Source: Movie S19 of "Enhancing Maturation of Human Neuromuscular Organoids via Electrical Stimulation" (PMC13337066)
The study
The authors grow 3D organoids containing spinal cord neurons and skeletal muscle from human induced pluripotent stem cells, train some with repeated electrical pulses, and compare them with unpaced controls.

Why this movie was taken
It shows a day 60 organoid from a second genetic background, the KOLF2.1J line, after chronic training with constant ("stable") settings: 0.5 Hz, 10 V, 10 ms pulses for 30 min every other day from about day 30. A companion movie shows an unpaced KOLF control. No pulses or drug are described as applied during filming. It is a single brightfield view with no fluorescent marker. One outer edge, where neural and muscle regions intercalate, was chosen so that the organoid (dark, right) fills about half the frame. Little medium was left, to limit drift. The source recordings last 10 min at 0.096 s per frame; the time span and playback speed of this file are not stated. Scale bar 50 µm.

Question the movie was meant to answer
Does the border of a trained KOLF organoid move without external stimulation, and if so how far, how often and in what pattern?

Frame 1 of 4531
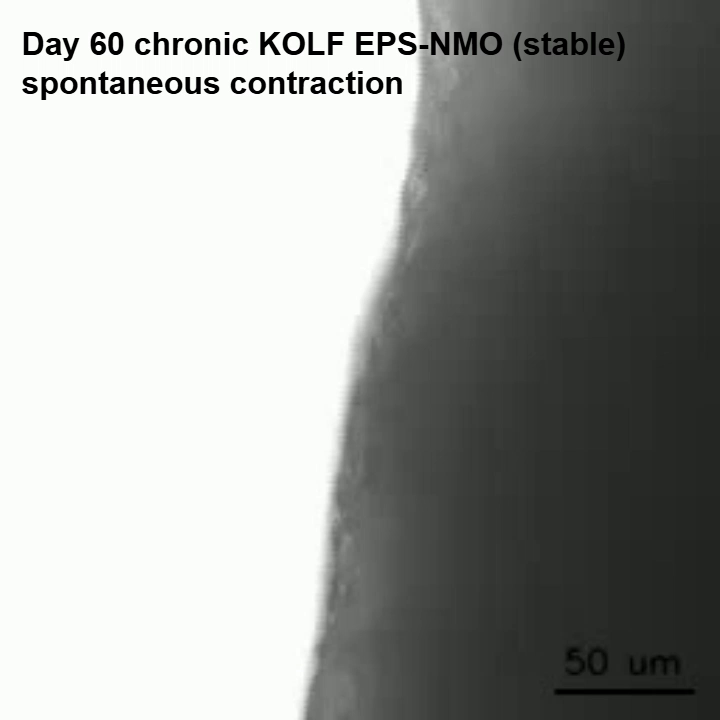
This organoid pairs spinal cord neurons with skeletal muscle, both derived from the same human stem cells, so it can hold a complete motor unit: motor neurons whose axons release acetylcholine onto muscle fibres. In such tissue, a burst of motor neuron firing opens acetylcholine receptors, the fibre membrane fires, calcium leaves the sarcoplasmic reticulum, and actin and myosin shorten the fibre. Skeletal muscle has no dedicated pacemaker, so unprompted twitches usually point to rhythmic drive from the neurons, although immature myotubes can also fire on their own. Without a blocker of the receptor, this movie cannot separate the two. It can show whether muscle trained for a month at 0.5 Hz now pulls on the organoid's edge with no pulse applied, and whether it does so regularly.

The tissue is dense and thick enough to block most of the light, so its fibres and neurons cannot be told apart. Only the thin rim transmits enough to show small, cell-scale texture. The border is continuous and smooth, with a shallow bend partway along, and no cells are visibly shedding from it. One frame cannot say whether the muscle is relaxed or shortened, so this outline serves as the reference position for later movement.

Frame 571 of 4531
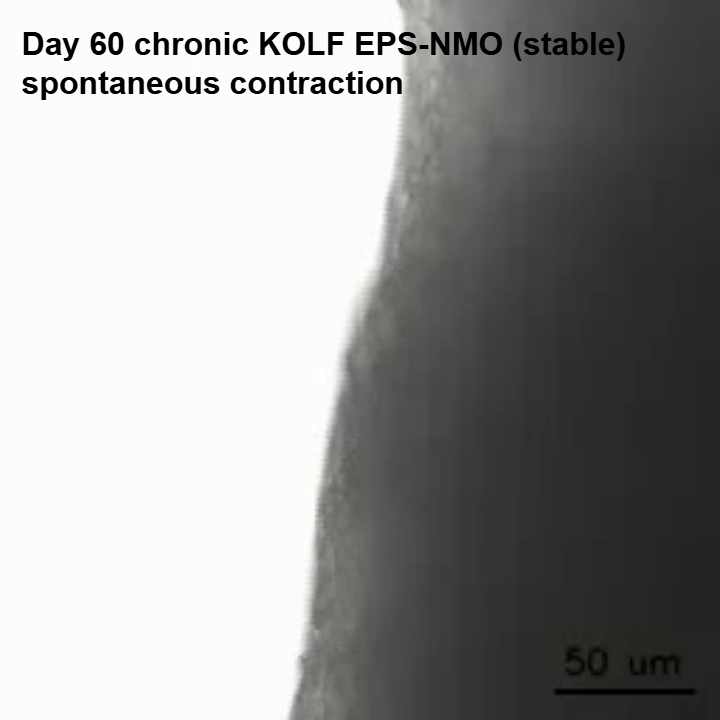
The organoid's edge has moved outward by roughly 4 to 5 µm, but in a way that looks more like slow displacement of the whole tissue than a muscle twitch. The border creeps in one direction without returning, and the stretches on either side of the bend advance by similar amounts, with the bend itself carried along. A twitch would pull the edge and let it go within about a second, as calcium is released and then pumped back into the sarcoplasmic reticulum, and a local group of fibres would probably dent or bulge one part of the rim.

More cell-scale texture has come into focus along the rim, so the organoid is probably settling or rolling slightly, despite the small volume of medium. Gradual loss of resting muscle tension remains possible, but nothing here demands it. At moments eight frames apart, the border never jumps inward by more than about 1 µm, so the muscle makes no obvious contraction in this stretch. Later movement should be judged against this shifting baseline.

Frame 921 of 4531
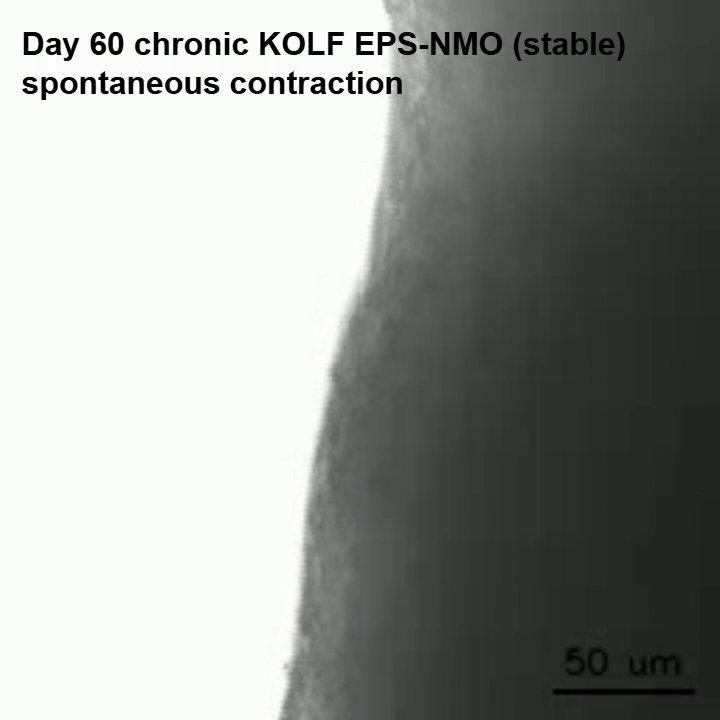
The organoid is still being carried outward as one piece, and nothing in this interval looks like muscle shortening. Its border gains about another 3 to 4 µm in gradual steps, with no clear recoil. The bend and a small surface bump farther along the edge also slide a few micrometres in the same direction along the border, keeping their shapes. Fibres pulling locally would probably change the spacing or curvature between such landmarks, so this strengthens the earlier reading of slow drift or rolling. The blurred stretch at the bend has sharpened slightly, which fits a small roll through focus.

A slow, organoid-wide loss of muscle tone could also push the edge outward, but would not readily explain the sideways slide. Motor neurons may still be firing, but no inward movement above about 1 µm appears at moments eight frames apart, so any twitch would have to be very small or very brief. The outward creep should therefore not be counted as contraction amplitude.

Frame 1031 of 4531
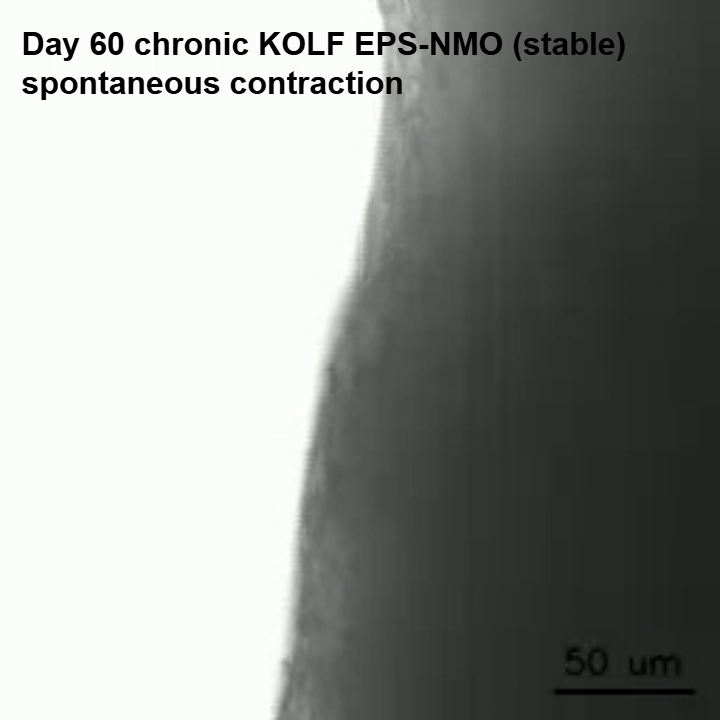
Muscle in the organoid has very probably contracted twice, the first movements in this movie that look like shortening. Soon after the interval begins, the stretch farther along the edge from the bend moves inward by up to 9 µm while the opposite stretch moves only about 2 µm. Within eight more frames the whole border is about 17 to 28 µm inward, most in that same far stretch, so some fibres may shorten before the rest. The rim there blurs into a broad band, so the tissue probably also tilted out of focus, making the exact amplitude uncertain. A rigid jolt to the dish is less likely with this uneven response but not excluded.

Most of the displacement is undone over about 30 frames, with a slow tail as calcium is pumped back and the stretched, viscous tissue recoils. Before the rim has regained its brightness, about 80 frames after the first pull, a weaker and more even one moves the border about 4 to 6 µm and is released within roughly 10 frames. It may recruit fewer fibres, perhaps because neurons or muscle had not fully recovered. The border ends about 2 to 3 µm beyond its starting position, so slow drift persists beneath the contractions. Two events cannot establish rhythm, nor whether motor neurons or the muscle itself triggered them.

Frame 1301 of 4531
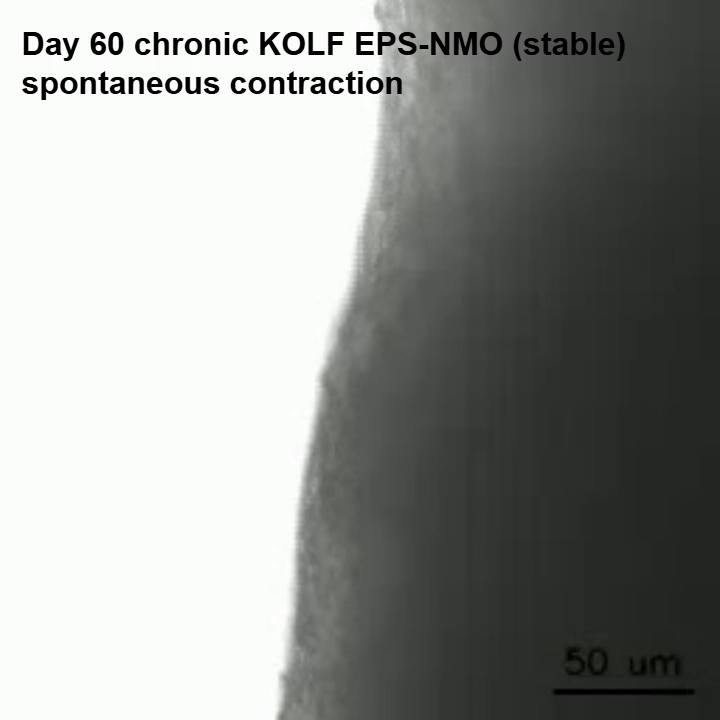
The organoid returns to mechanical rest, and its muscle makes no further large or moderate pull in this interval. The border shifts inward by only about 1 µm shortly after the interval begins and relaxes again over some tens of frames, which could be a very weak twitch or part of the settling. It ends within about 1 µm of where it began. The bump beside the bend and the one farther along slide about 4 µm along the edge in the same direction. Much of that slide comes early, so it may include late viscous recoil from the contractions, but its continuation as cell-scale texture sharpens fits the slow roll already seen.

The lack of lasting inward displacement argues against sustained, tetanus-like shortening. It also means the earlier pulls left no clear change in the border's shape. The muscle may be waiting for the next burst of motor neuron firing, or for its own membrane to fire again. Nearly 300 frames without an obvious pull already argue against a regular 0.5 Hz rhythm, if file frames are 0.096 s apart.

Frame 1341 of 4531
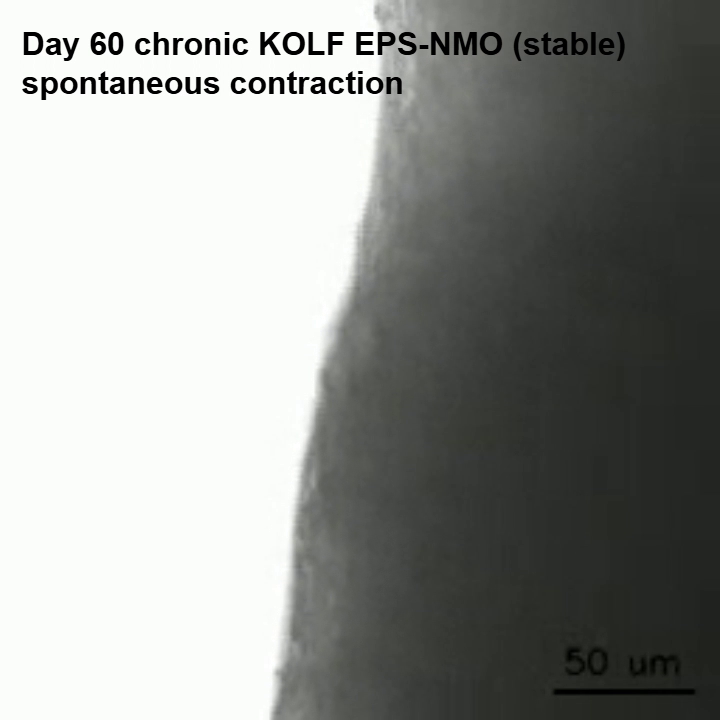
The organoid contracts strongly again. The border stays close to rest at first, apart from a slip of under 1 µm in the stretch farther along from the bend, then is abruptly pulled inward by roughly 18 to 25 µm. Pull size and one-sided blurring resemble the first event, making an accidental jolt less likely and recurrent muscle contraction more convincing.

The inward position lasts at least 8 but fewer than 24 frames. During it, the stretch beyond the bend begins to return while the opposite stretch moves further in, so the tissue tilts as it shortens. Many fibres, perhaps recruited by a motor neuron burst, probably pull together from within the mass, with force shifting or decaying unevenly. Tilt makes the amplitude approximate.

Relaxation is mostly complete soon afterward, but the bump sits about 1 to 2 µm back along the edge, against the slow slide, and the rim looks darker, so the organoid has not resumed quite the same orientation. The two large pulls are nearly 400 frames apart, with only the weaker one between them, so this is not yet a rhythm.

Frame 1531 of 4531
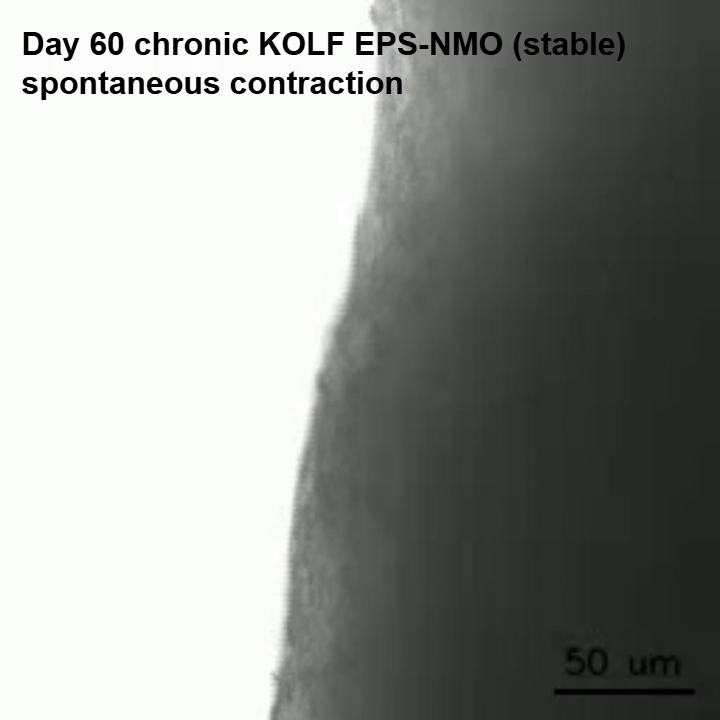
The organoid is back at mechanical rest, and its muscle makes no other pull in the roughly 190 frames after the second large contraction. Its muscle has relaxed without obvious residual shortening: the border settles about 1 µm farther out and keeps the same bend. The bump beside the bend and the one farther along both slide some 2 µm along the edge, keeping their spacing, so the tissue is moving as one body rather than being pulled locally.

Cell-scale texture along the rim is sharper again and the rim is lighter, most of this within about 40 frames, so the tilt left by the contraction is probably being undone by slow viscoelastic recoil, with the older roll added to it. The border was followed at moments eight frames apart, closer than the duration of the large pulls, so a similar contraction is unlikely to have been missed. The pattern so far is brief, large pulls separated by apparent rest, with one weaker pull, but neither its regularity nor its neural origin is shown.

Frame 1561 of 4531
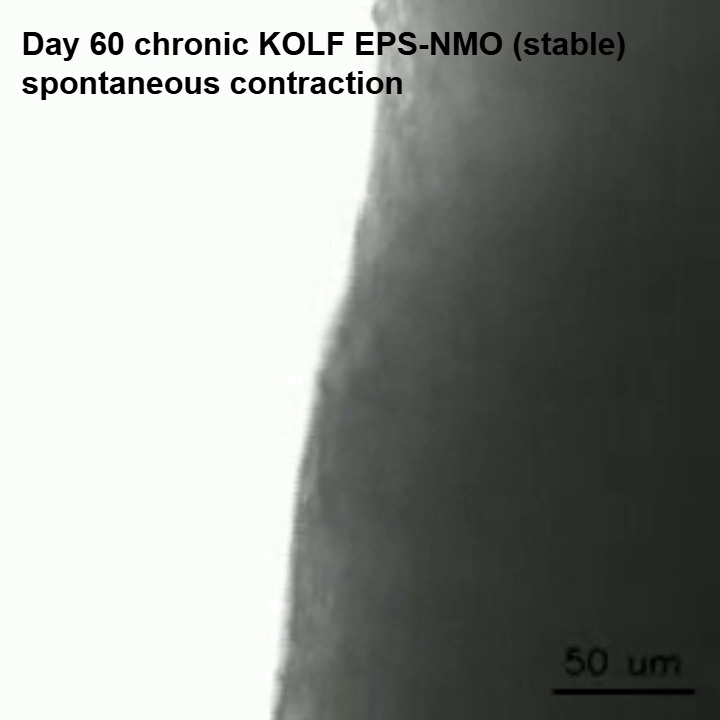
The organoid makes its third large pull. The border stays at rest briefly, then the stretch farther along from the bend slips about 2 µm along the edge while moving inward by less than 1 µm. Within about eight frames the border is pulled inward along its whole visible length by roughly 16 to 25 µm. Both the pull and most of the release fit within about 16 frames, with about 3 µm left to recover, most of it within the next 10 frames. That quick release followed by slower settling fits calcium reuptake and cross-bridge detachment, then viscoelastic recoil. Again one stretch of rim blurs more than the other, so tilt adds to the apparent amplitude.

Both bumps return to within 1 µm of their earlier place along the edge, but the rim is darker with less visible cell texture, much as after the second large pull. This repeated aftermath suggests that a similar set of fibres is pulling against the same constraints. Similar amplitude across three events probably reflects coordinated recruitment, perhaps by a motor neuron burst. This gap, about 225 to 230 frames, is shorter than the nearly 400 between the first two large pulls, so the spacing is not regular.

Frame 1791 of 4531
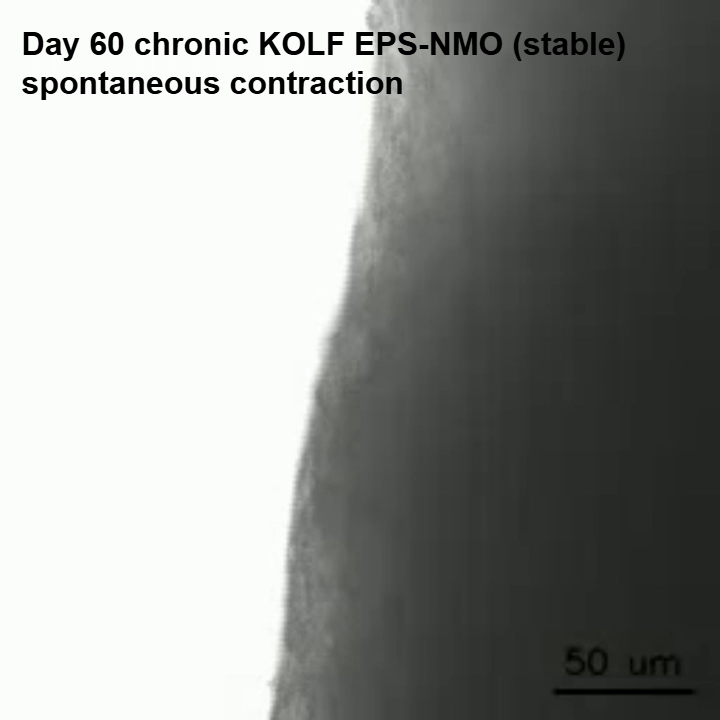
The organoid relaxes fully after its third large contraction, and its muscle shows no further pull in this interval. Within about 40 frames the rim lightens and cell-scale texture sharpens, so most of the tilt left by the pull has been undone. After that the border barely moves, ending within about 1 µm of where it began on most of its length, while the bumps have slid about 2 to 3 µm along the edge. Fast recovery followed by slow creep fits viscoelastic recoil running into the older roll.

This is the same aftermath as before, so repeated pulls have not visibly damaged or lastingly shortened the tissue. If file frames match the recording's 0.096 s, large pulls at the 0.5 Hz training rate would come about every 21 frames; none appears in about 230. The muscle is therefore firing in rarer, separate episodes, perhaps set by bursting motor neurons, although twitches below about 1 µm could still be missed.

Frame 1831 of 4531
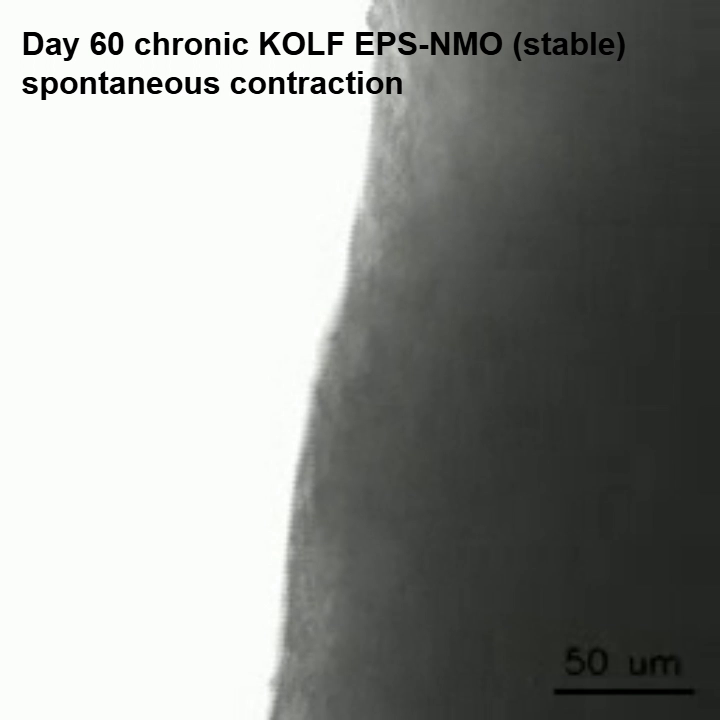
The organoid makes its fourth large pull, which builds unevenly. The border beyond the bend moves inward first, by about 7 µm, while still sharp, and the opposite stretch moves by only about 3 µm; surface features slip about 5 µm along the edge at the same time. The whole border is then pulled to about 17 to 26 µm from rest, blurring beyond the bend. The first large pull began with the same bias. This may mean that one group of fibres is activated before the rest are recruited, but a small separate twitch just before the main pull, or tilt at its start, would look similar.

Release is quick again: the border returns to within about 2 µm of rest in at most 8 frames, then settles to its earlier line. The features slip back to within 1 µm of their earlier place along the edge, and only the darker rim repeats the earlier aftermath.

This pull comes about 265 frames after the third, close to the previous gap. Two similar gaps hint at a slow, recurring burst cycle, but whether motor neurons or muscle sets it remains open.

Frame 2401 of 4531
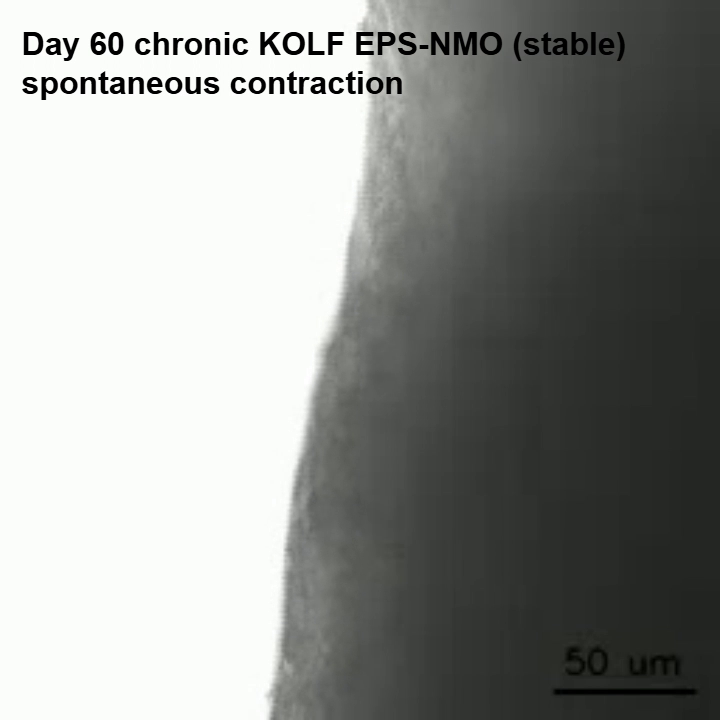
The organoid recovers from its fourth large contraction and stays mostly at rest, with one weak twitch-like movement. Its muscle keeps no obvious residual shortening: beyond the bend the border ends within about 1 µm of where it began, with the same bend. The bumps slide about 3 to 4 µm along the edge, while the rim lightens and cell-scale texture sharpens within some tens of frames. This matches the recovery after earlier pulls, probably viscoelastic recoil running into the slow roll, and gives no sign that repeated contraction has damaged or reshaped the border.

A little over halfway through, the whole border moves inward by about 2 µm, slightly more in the stretch farther along from the bend, slips about 2 µm along the edge and returns within roughly 16 frames. A smaller shift of about 1 µm comes earlier, about 80 frames after the large pull. These may be twitches of few fibres, or deep contractions that barely reach this border. If gaps of 230 to 265 frames had continued, about two more large pulls would fall in these 570 frames, and none does. This argues against a fixed cycle of large pulls, although the weak twitch could mark a burst that recruited little muscle.

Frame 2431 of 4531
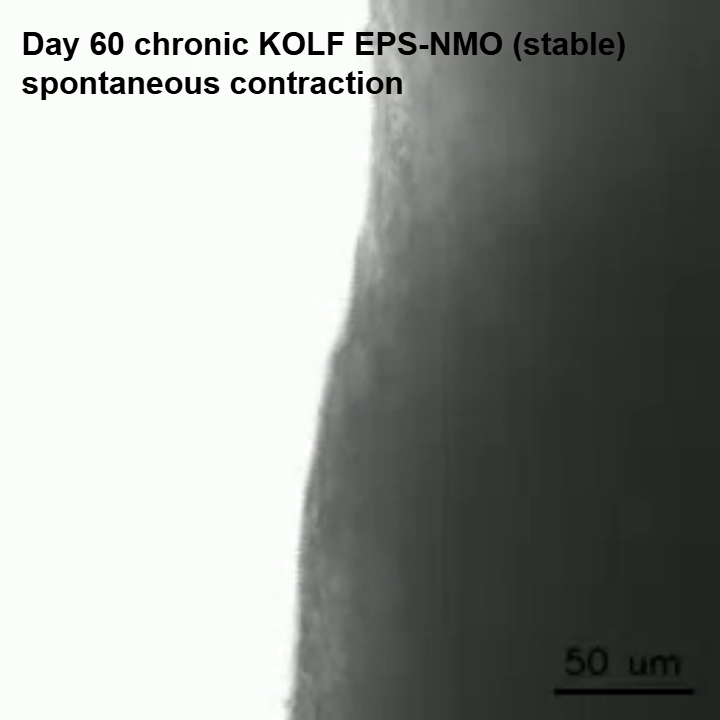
The organoid's muscle is probably contracting again, though only a modest pull is visible so far. After staying at rest, the border moves inward within about 8 frames by about 6 µm beyond the bend but only about 3 µm on the opposite side, still sharp. This uneven pull resembles the first stage of the fourth large contraction, so one group of fibres may be shortening before the rest are recruited. A weaker, separate twitch would look the same.

As the pull begins, the surface also slips about 4 µm along the edge, as it did at the start of the two previous large pulls. Fibres lying obliquely to this border, or deeper in the mass, would drag the rim sideways as well as inward, so the tissue is probably being turned as it shortens. No full pull came just before: the border held its line to within about 0.3 µm for more than 20 frames. About 620 frames separate this from the fourth large event, and only the weak twitch lies clearly between them, so the earlier gaps of 230 to 265 frames are not being kept.

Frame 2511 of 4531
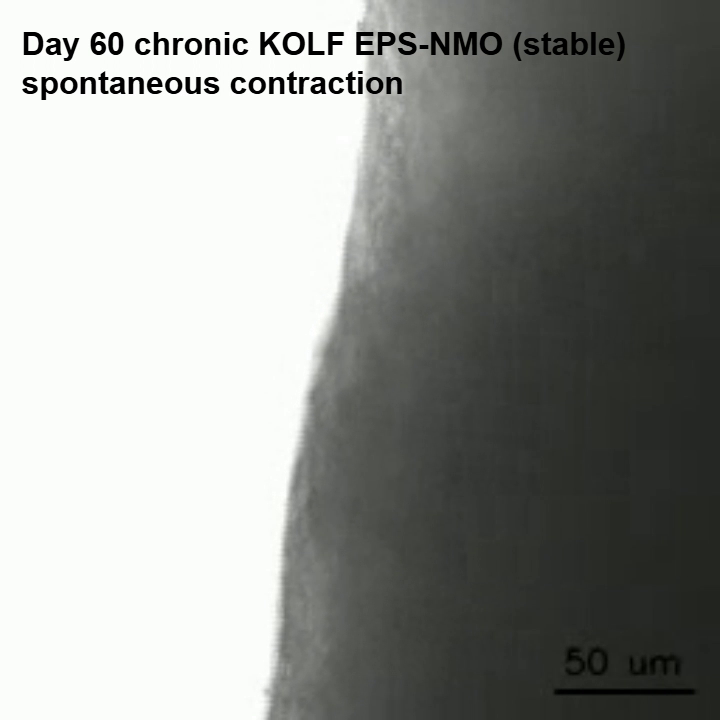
The organoid completes a fifth large contraction, so the modest pull in the last note was probably its first stage. Within about 10 frames the stretch beyond the bend goes from about 6 µm to roughly 18–20 µm inside its later resting position and blurs. The opposite stretch moves less, so the tissue again tilts as it shortens. As in the fourth event, this could mean that one group of fibres activates before others are recruited, although two closely spaced twitches remain possible.

Relaxation is mostly finished within the next 14 frames. Calcium reuptake and cross-bridge detachment would explain that fast release. About 50 frames after the peak, the stretch beyond the bend is drawn in again by only about 1 to 2 µm and lets go over some 20 frames, perhaps a weak after-twitch of a few fibres, or tissue settling. The border returns almost to its resting line, but a shoulder gradually emerges at the bend, with a blurred stretch beside it. Viscoelastic recoil and slow rolling are probably bringing a different part of the surface into profile, rather than muscle holding a local deformation. The source of the drive remains open.

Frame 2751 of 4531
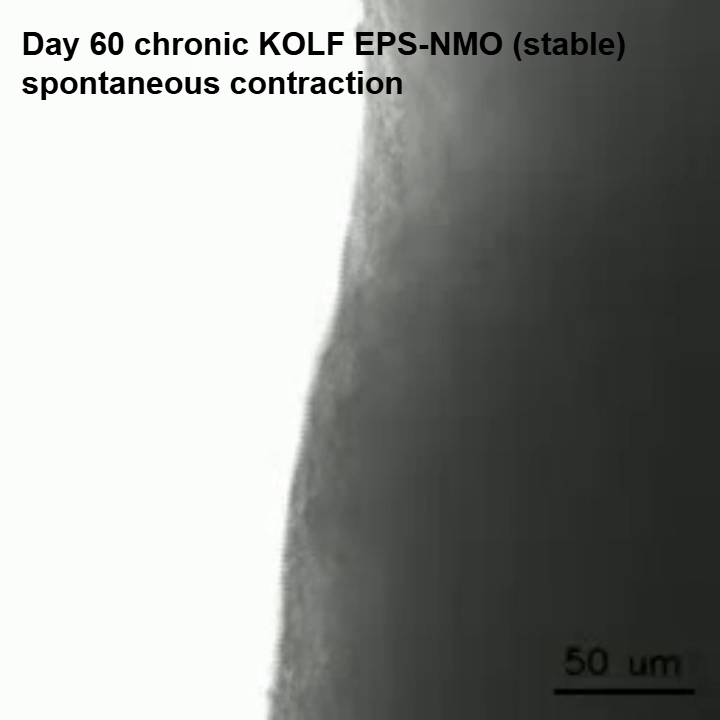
The organoid stays at mechanical rest after its fifth large contraction, and its muscle keeps no visible shortening. The border holds its line to within about 1 µm. Within the first 40 frames the rim regains cell-scale texture, and the blurred stretch beside the shoulder sharpens as the surface slides by less than 1 µm along the edge. The shoulder itself remains while the neighbouring border stays still, which fits a slightly rotated surface better than fibres holding a local pull. Viscoelastic recoil therefore seems largely finished, and the slow roll has nearly stopped.

No pull appears at moments eight frames apart until the very end, when the surface slips 1 to 2 µm along the edge and the stretch farther along from the bend moves inward by about 0.6 µm. Larger pulls have begun with a similar slip, so this may be the start of another, although it is too small to prove shortening. The muscle has now made no large pull for about 300 frames, longer than the 225 to 265 frame gaps seen before. This weakens the idea of a fixed burst cycle and favours irregular episodes, whether started by motor neurons or by the muscle itself.

